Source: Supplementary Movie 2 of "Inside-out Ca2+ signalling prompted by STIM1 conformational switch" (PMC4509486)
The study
STIM1 sits in the membrane of the endoplasmic reticulum (ER), senses calcium inside it and controls ORAI1 calcium channels in the plasma membrane. The authors use mutants, protein biophysics and live-cell imaging to ask how a signal from inside the ER reaches the cytosolic part of STIM1.

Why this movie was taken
It is part of a two-piece assay in which STIM1 is split and the pieces are tagged separately. Live HEK293 cells co-express both; one cell is shown in two greyscale confocal channels. Left: YFP-SOAR, the ORAI1-activating piece, with no membrane anchor. Right: STIM1-1-310-CFP, wild type (WT), which keeps the ER-luminal part, the transmembrane segment and the first cytosolic coiled coil (CC1). Ionomycin (2.5 µM, labelled in the frames) is used to empty ER calcium stores. The printed clock runs from 0 to 280 s over 15 frames, about 20 s apart if evenly spaced. Scale bar 5 µm.

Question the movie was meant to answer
Where is each piece in the cell, and does the distribution of either one change after ionomycin?

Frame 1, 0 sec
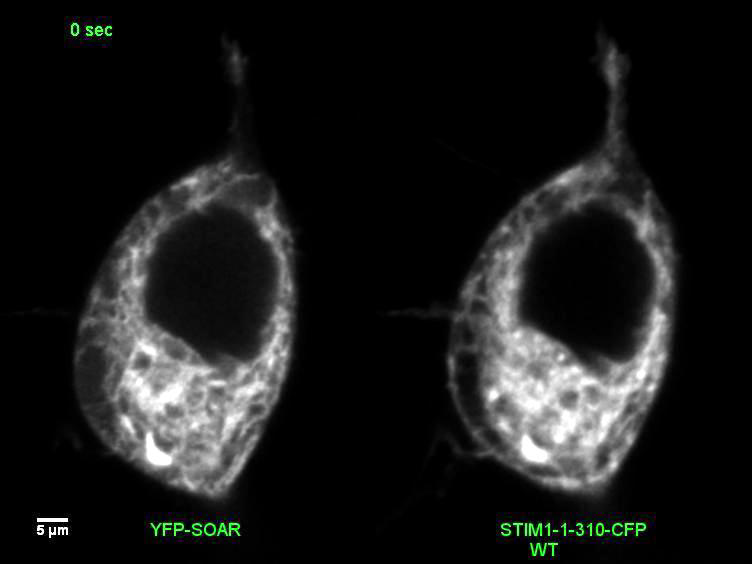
STIM1 reports ER calcium to the plasma membrane. Other work shows that, with stores full, calcium binds its luminal EF-SAM domain and the cytosolic CC1 folds back to hold SOAR close to the ER. When stores empty, the luminal domains and CC1 rearrange, releasing SOAR to reach and open ORAI1. Here that clamp is cut in two: STIM1-1-310-CFP keeps the sensor, membrane anchor and CC1, while YFP-SOAR has no anchor and can stay on the ER only by binding something there. The experiment asks whether store depletion breaks that hold.

The cell appears to be at rest, with no ionomycin label yet. STIM1-1-310 marks the ER, a dense mesh beside the nucleus thinning into strands toward the cell edge. SOAR follows much the same strands and perinuclear mesh and is scarce in the nucleus, so most of it is probably docked on the ER by CC1, though co-distribution alone does not prove binding. Faint SOAR signal in the ER-poor pocket at the cell margin, darker in the CFP channel, suggests a small free cytosolic pool. A very bright crescent shared by both pieces is probably stacked or aggregated ER membrane from overexpression. SOAR shows no clear separate enrichment at the plasma membrane.

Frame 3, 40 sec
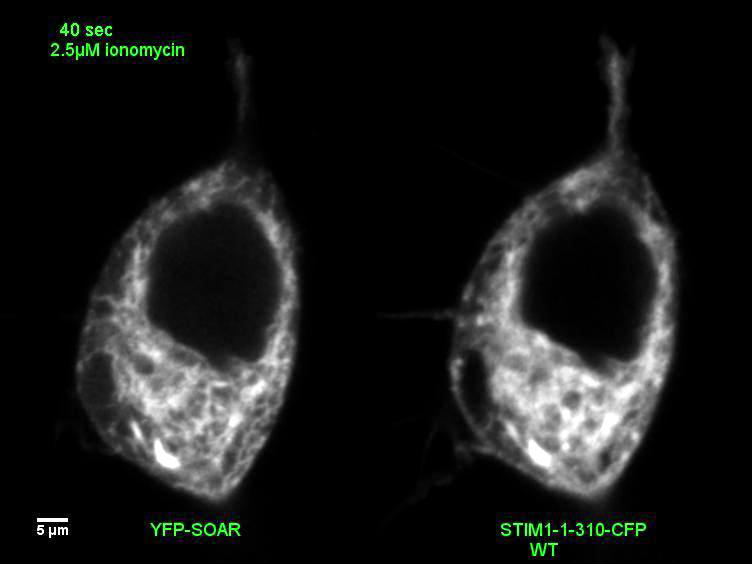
The clamp still holds at 40 s, when the ionomycin label first appears: SOAR remains on the same strands and perinuclear mesh as STIM1-1-310. SOAR has not visibly flooded the ER-poor pocket at the cell margin, where released protein should show first, and the nucleus stays dark. STIM1-1-310 also keeps its continuous ER pattern, without new puncta. Ionomycin has probably only just reached the cell. It must still carry calcium out of the ER until EF-SAM loses its own, and only then can the luminal domains pair and rearrange CC1.

The ER itself is moving. Strands shift and the marginal pocket changes shape, with ER strands dividing its lower end while its middle clears, but this began before the label appeared, so it is probably ordinary ER remodelling. SOAR across the cell dims by about 8% over these 40 s, also from before the label. Because SOAR in the pocket falls as well and STIM1-1-310 does not, bleaching of YFP explains it better than release. These 40 s therefore serve mainly as the baseline.

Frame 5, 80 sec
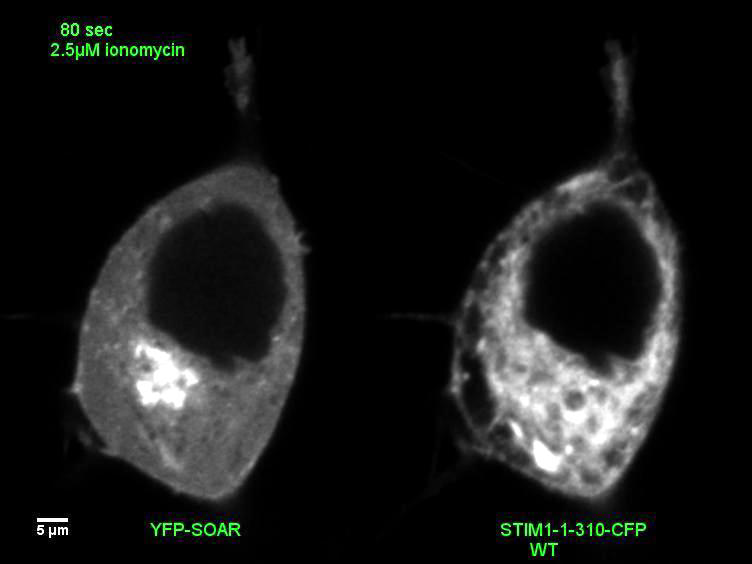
Between 60 and 80 s the clamp lets go: SOAR leaves the ER while STIM1-1-310 stays there. Loosening has probably begun by 60 s, when SOAR still traces the ER but has brightened by about 30% in the marginal pocket, where STIM1-1-310 is unchanged. By 80 s SOAR is an almost even haze through the cytosol, about twice as bright again in that pocket. This fits falling ER calcium rearranging CC1 so that it no longer binds SOAR, although calcium itself is not measured. SOAR also drains from most of the bright crescent, whereas STIM1-1-310 remains, so its hold there was largely reversible.

Some SOAR gathers in a compact, Golgi-like cluster beside the nucleus, with no matching STIM1-1-310 enrichment and a few small SOAR dots nearby. SOAR there is brighter than before release, so it has accumulated and not simply been unmasked. SOAR's basic residues may bind acidic Golgi lipids, but there is no Golgi marker. SOAR still stays out of the nucleus. In the study's C227W movie, where SOAR is cytosolic from the start, the nucleus holds about half the cytosolic level, so entry is probably slow rather than blocked. The cell edge is no brighter than the nearby cytosol, so this shows release from the ER, not clear plasma-membrane recruitment or ORAI1 activation.

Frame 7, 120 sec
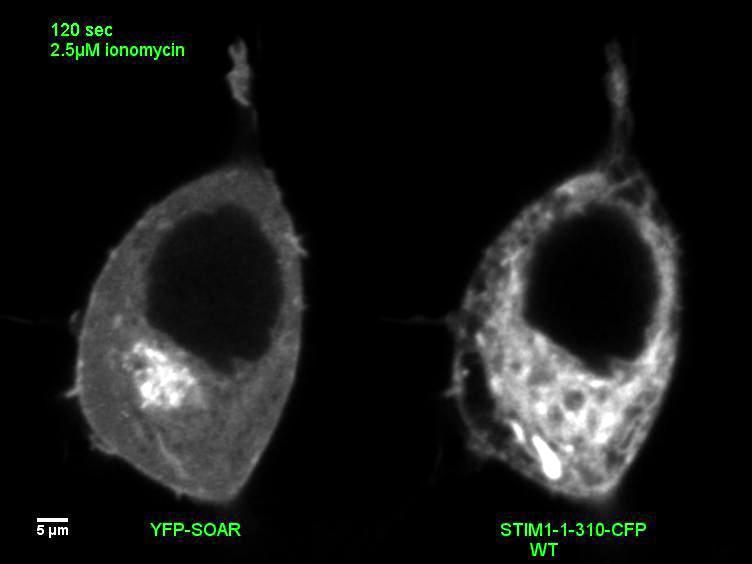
Release completes and holds: by 100 to 120 s SOAR's last resemblance to the ER mesh weakens further, and SOAR fills the marginal pocket that STIM1-1-310 leaves mostly dark. With no visible return to the strands, CC1 has probably stayed in its rearranged, non-binding form because stores remain low, though calcium is not measured. STIM1-1-310 forms no obvious new puncta, as might be expected of a piece lacking the polybasic tail that helps full-length STIM1 settle at ER–plasma membrane junctions.

Freed SOAR now also collects at the cell surface. Along the pocket side its edge is about 15% brighter than the cytosol just inside, where at 80 s it was level. In the thin process SOAR nearly doubles while STIM1-1-310 is unchanged and SOAR in the cell as a whole dims. Binding to plasma membrane, perhaps to endogenous ORAI1, would explain this; similar plasma-membrane-like decoration follows release of a longer SOAR-containing piece in other work (PMC7042325).

SOAR's Golgi-like cluster dims roughly in step with the whole cell, so bleaching could account for much of it, and it looks more finely structured. Several small SOAR dots lie beside it at 100 s, perhaps vesicles. A thin streak of SOAR remains on the STIM1-1-310 crescent, which itself becomes more elongated, so release there is incomplete.

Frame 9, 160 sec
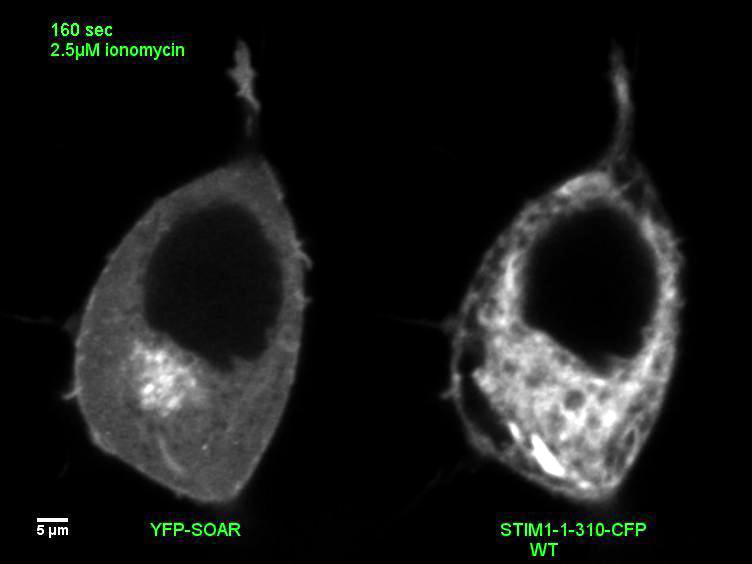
The two pieces stay uncoupled through 160 s, and the ER's own movement now shows it: STIM1-1-310 strands rearrange around the marginal pocket and near the opposite cell edge, yet SOAR stays an even haze that does not follow them. Before ionomycin, SOAR traced the same strands. About 80 s after release there is no visible re-docking, so CC1 has probably not regained its SOAR-binding form, as expected if stores remain empty. STIM1-1-310 still keeps a continuous mesh without clear puncta; any luminal pairing happens below this resolution.

SOAR's Golgi-like cluster dims a little more but keeps its place, and a faint streak persists along the STIM1-1-310 crescent. Slow loss of SOAR, bleaching or focus drift could each explain the dimming. SOAR remains bright in the thin process and faintly along the cell edge. In the process, high membrane area relative to volume would favour weak plasma-membrane binding, but this edge signal has not clearly grown.

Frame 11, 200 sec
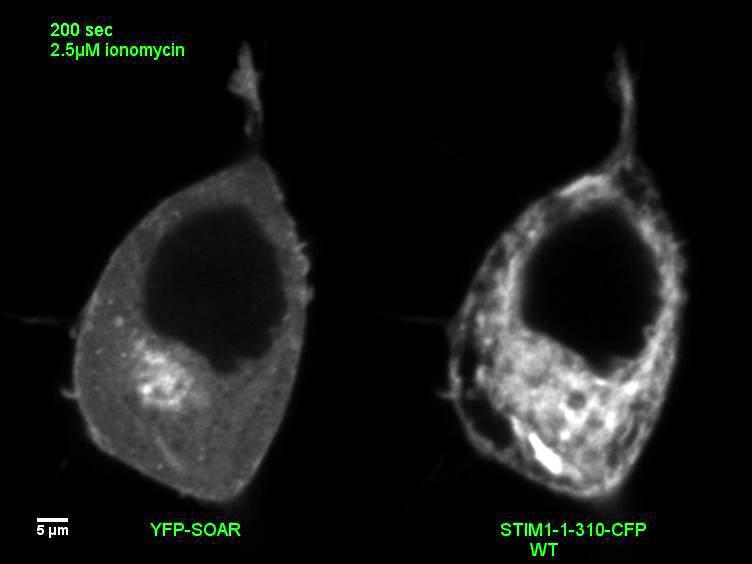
SOAR stays released through 200 s, about two minutes after it came off the ER. STIM1-1-310 keeps reshaping its mesh, pushing ER into the upper part of the marginal pocket, yet SOAR does not trace the new strands. CC1 therefore probably still cannot bind SOAR, as expected if stores remain low. STIM1-1-310 shows no new plasma-membrane puncta; its few brighter spots look like ER strands seen in cross-section.

The membrane-associated-looking pools of SOAR persist. Its Golgi-like cluster dims by about a tenth, roughly twice as much as SOAR in the whole cell, so bleaching alone may not explain it; some SOAR may be leaving, or focus may have shifted. Its texture opens into a more ring-like shape. A few small SOAR dots, of the kind seen near it since 80 to 100 s, remain in the nearby cytosol, one prominent at 180 s and several at 200 s, with no obvious STIM1-1-310 counterparts. They could be vesicles or Golgi elements carrying SOAR, but small SOAR aggregates are also possible. SOAR keeps its modest enrichment at the cell edge and stays bright in the thin process, consistent with a small plasma-membrane-bound pool.

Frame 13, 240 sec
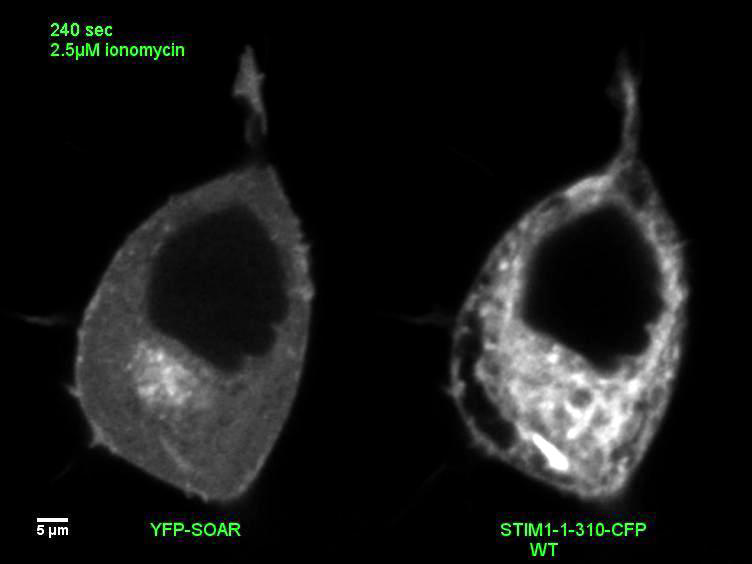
CC1 still shows no sign of recapturing SOAR at 240 s, nearly three minutes after release. The ER again provides the test: STIM1-1-310 now marks a short, bright strand or sheet edge within the perinuclear mesh, and its membrane has drawn back from parts of the marginal pocket. SOAR neither lights up the new strand nor leaves the pocket. CC1 therefore probably remains in its non-binding form, as expected with stores still low. STIM1-1-310 forms no clear new plasma-membrane puncta, and the faint SOAR streak along its crescent persists.

SOAR's hold on the cell surface strengthens slightly. Along the pocket side its edge is now about a quarter brighter than the cytosol just inside, up from about 17% at 200 s, with no matching gain for STIM1-1-310. Slow binding to plasma-membrane ORAI1 or acidic lipids is a likely reason, but neither is imaged. The gain is smaller averaged around the whole cell.

The Golgi-like SOAR pool is less stable. A few dots lie around the cluster at 220 s and fewer stand out by 240 s, while the cluster becomes diffuse and more filled in, so its ring-like opening was transient. Vesicles or Golgi elements crossing the focal plane could explain this, so it does not establish progressive Golgi fragmentation.

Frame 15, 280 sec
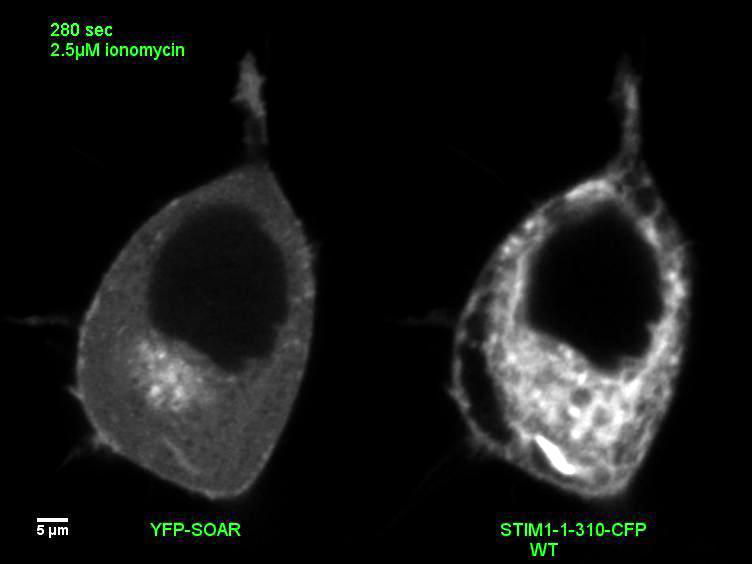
CC1 has still not recaptured SOAR when the movie ends, about 200 s after release. STIM1-1-310 keeps rearranging with the ER: the bright perinuclear strand lasts through 260 s, then gives way to shorter pieces and loops by 280 s, while the marginal pocket stays largely free of ER. SOAR follows none of this and still fills the pocket. The loops could be early ER fragmentation, which ionomycin causes in neurons, although there it required NMDA receptors (PMC2668765). Ordinary remodelling or a focus shift fits at least as well.

SOAR's Golgi-like cluster turns granular again without breaking up, and its streak along the STIM1-1-310 crescent persists. SOAR still outlines the cell edge, about a quarter brighter than the cytosol just inside along the pocket side, and fills the thin process, so a modest surface-bound pool has lasted. The nucleus stays dark.

In this cell, then, ionomycin redistributes SOAR from the ER to the cytosol, a juxtanuclear cluster and, modestly, the cell edge, while STIM1-1-310 stays on the ER. That supports depletion switching CC1 from holding SOAR to letting it go, without a covalent link between the pieces. Refilling was not tested, so reversibility remains open, and neither ER calcium nor ORAI1 activity is shown.

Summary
STIM1 couples ER calcium to ORAI1. In current models, with stores full, CC1 clamps SOAR near the ER. When luminal calcium falls, EF-SAM and the transmembrane segments rearrange CC1, and SOAR is freed. Here SOAR has no anchor, so its location reports whether the clamp holds. At 0 s SOAR shared the ER mesh and strands with STIM1-1-310, consistent with docking on CC1. It was still there at 40 s, when the ionomycin label appeared. At 60 s it still traced the ER, but a slight gain in an ER-poor pocket at the cell margin suggests that loosening had begun. By 80 s SOAR had spread through the cytosol, while STIM1-1-310 stayed on the ER. A bright SOAR cluster stood out beside the nucleus, with small dots near it that varied from 80 s onward. From 80 to 280 s the ER kept remodelling, but SOAR did not follow it or visibly re-dock, so CC1 probably stayed in its non-binding form. Meanwhile SOAR became modestly enriched at the cell edge, by about 15% over nearby cytosol at 120 s and about a quarter by 240 s along one side, and it brightened roughly fourfold in the thin process.

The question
Before ionomycin, both pieces lie on the ER, with perhaps a little free SOAR. Afterwards SOAR becomes mainly cytosolic, with a juxtanuclear cluster and a modest edge signal, and stays out of the nucleus. STIM1-1-310 keeps its ER distribution apart from remodelling. The movie answers this clearly for this cell: compare 0–60 s with 80 s, then 160, 200 and 280 s for persistence. The mechanism is answered only partly. Co-distribution does not prove binding, ER calcium is not measured, and ionomycin also raises cytosolic calcium. The study's other movies help: with the C227W mutant SOAR is cytosolic from the start, and in the CAD movie a cell with no visible STIM1 piece has CAD in cytosol and nucleus throughout. A similar split pair loses FRET and co-localisation after ionomycin (PMC9304783). Without a vehicle control or refilling, this cell alone cannot show that luminal sensing causes the release, or whether it reverses.

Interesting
1. Freed SOAR forms a bright cluster beside the nucleus, without matching STIM1-1-310. It gains signal as the ER loses it, so it is not only unmasked. A smaller juxtanuclear spot exists before ionomycin in the C227W movie, so such accumulation may not need the drug. It could be binding acidic Golgi lipids. I am confident of the cluster, less so of its identity. A Golgi marker, basic-residue mutants and PI4P depletion would test this.

2. A thin SOAR streak persists on the bright STIM1-1-310 crescent, which becomes more elongated between 100 and 120 s. Stacked ER might trap SOAR, or some CC1 there may keep binding it. The streak is clear, the cause uncertain. Photobleaching recovery, local FRET and electron microscopy could separate these.

3. Release is quick, surface recruitment slower. Most SOAR leaves the ER between 60 and 80 s, perhaps after a small start by 60 s, while the edge enriches over minutes. In the study's surface-imaging (TIRF) movie of ORAI1-expressing cells, SOAR near the membrane also climbs slowly, about threefold, with WT STIM1-1-310. Limited ORAI1 here might keep the gain small; that is a guess. Faster imaging with an ER calcium sensor, and ORAI1 knockout or overexpression, would test it.

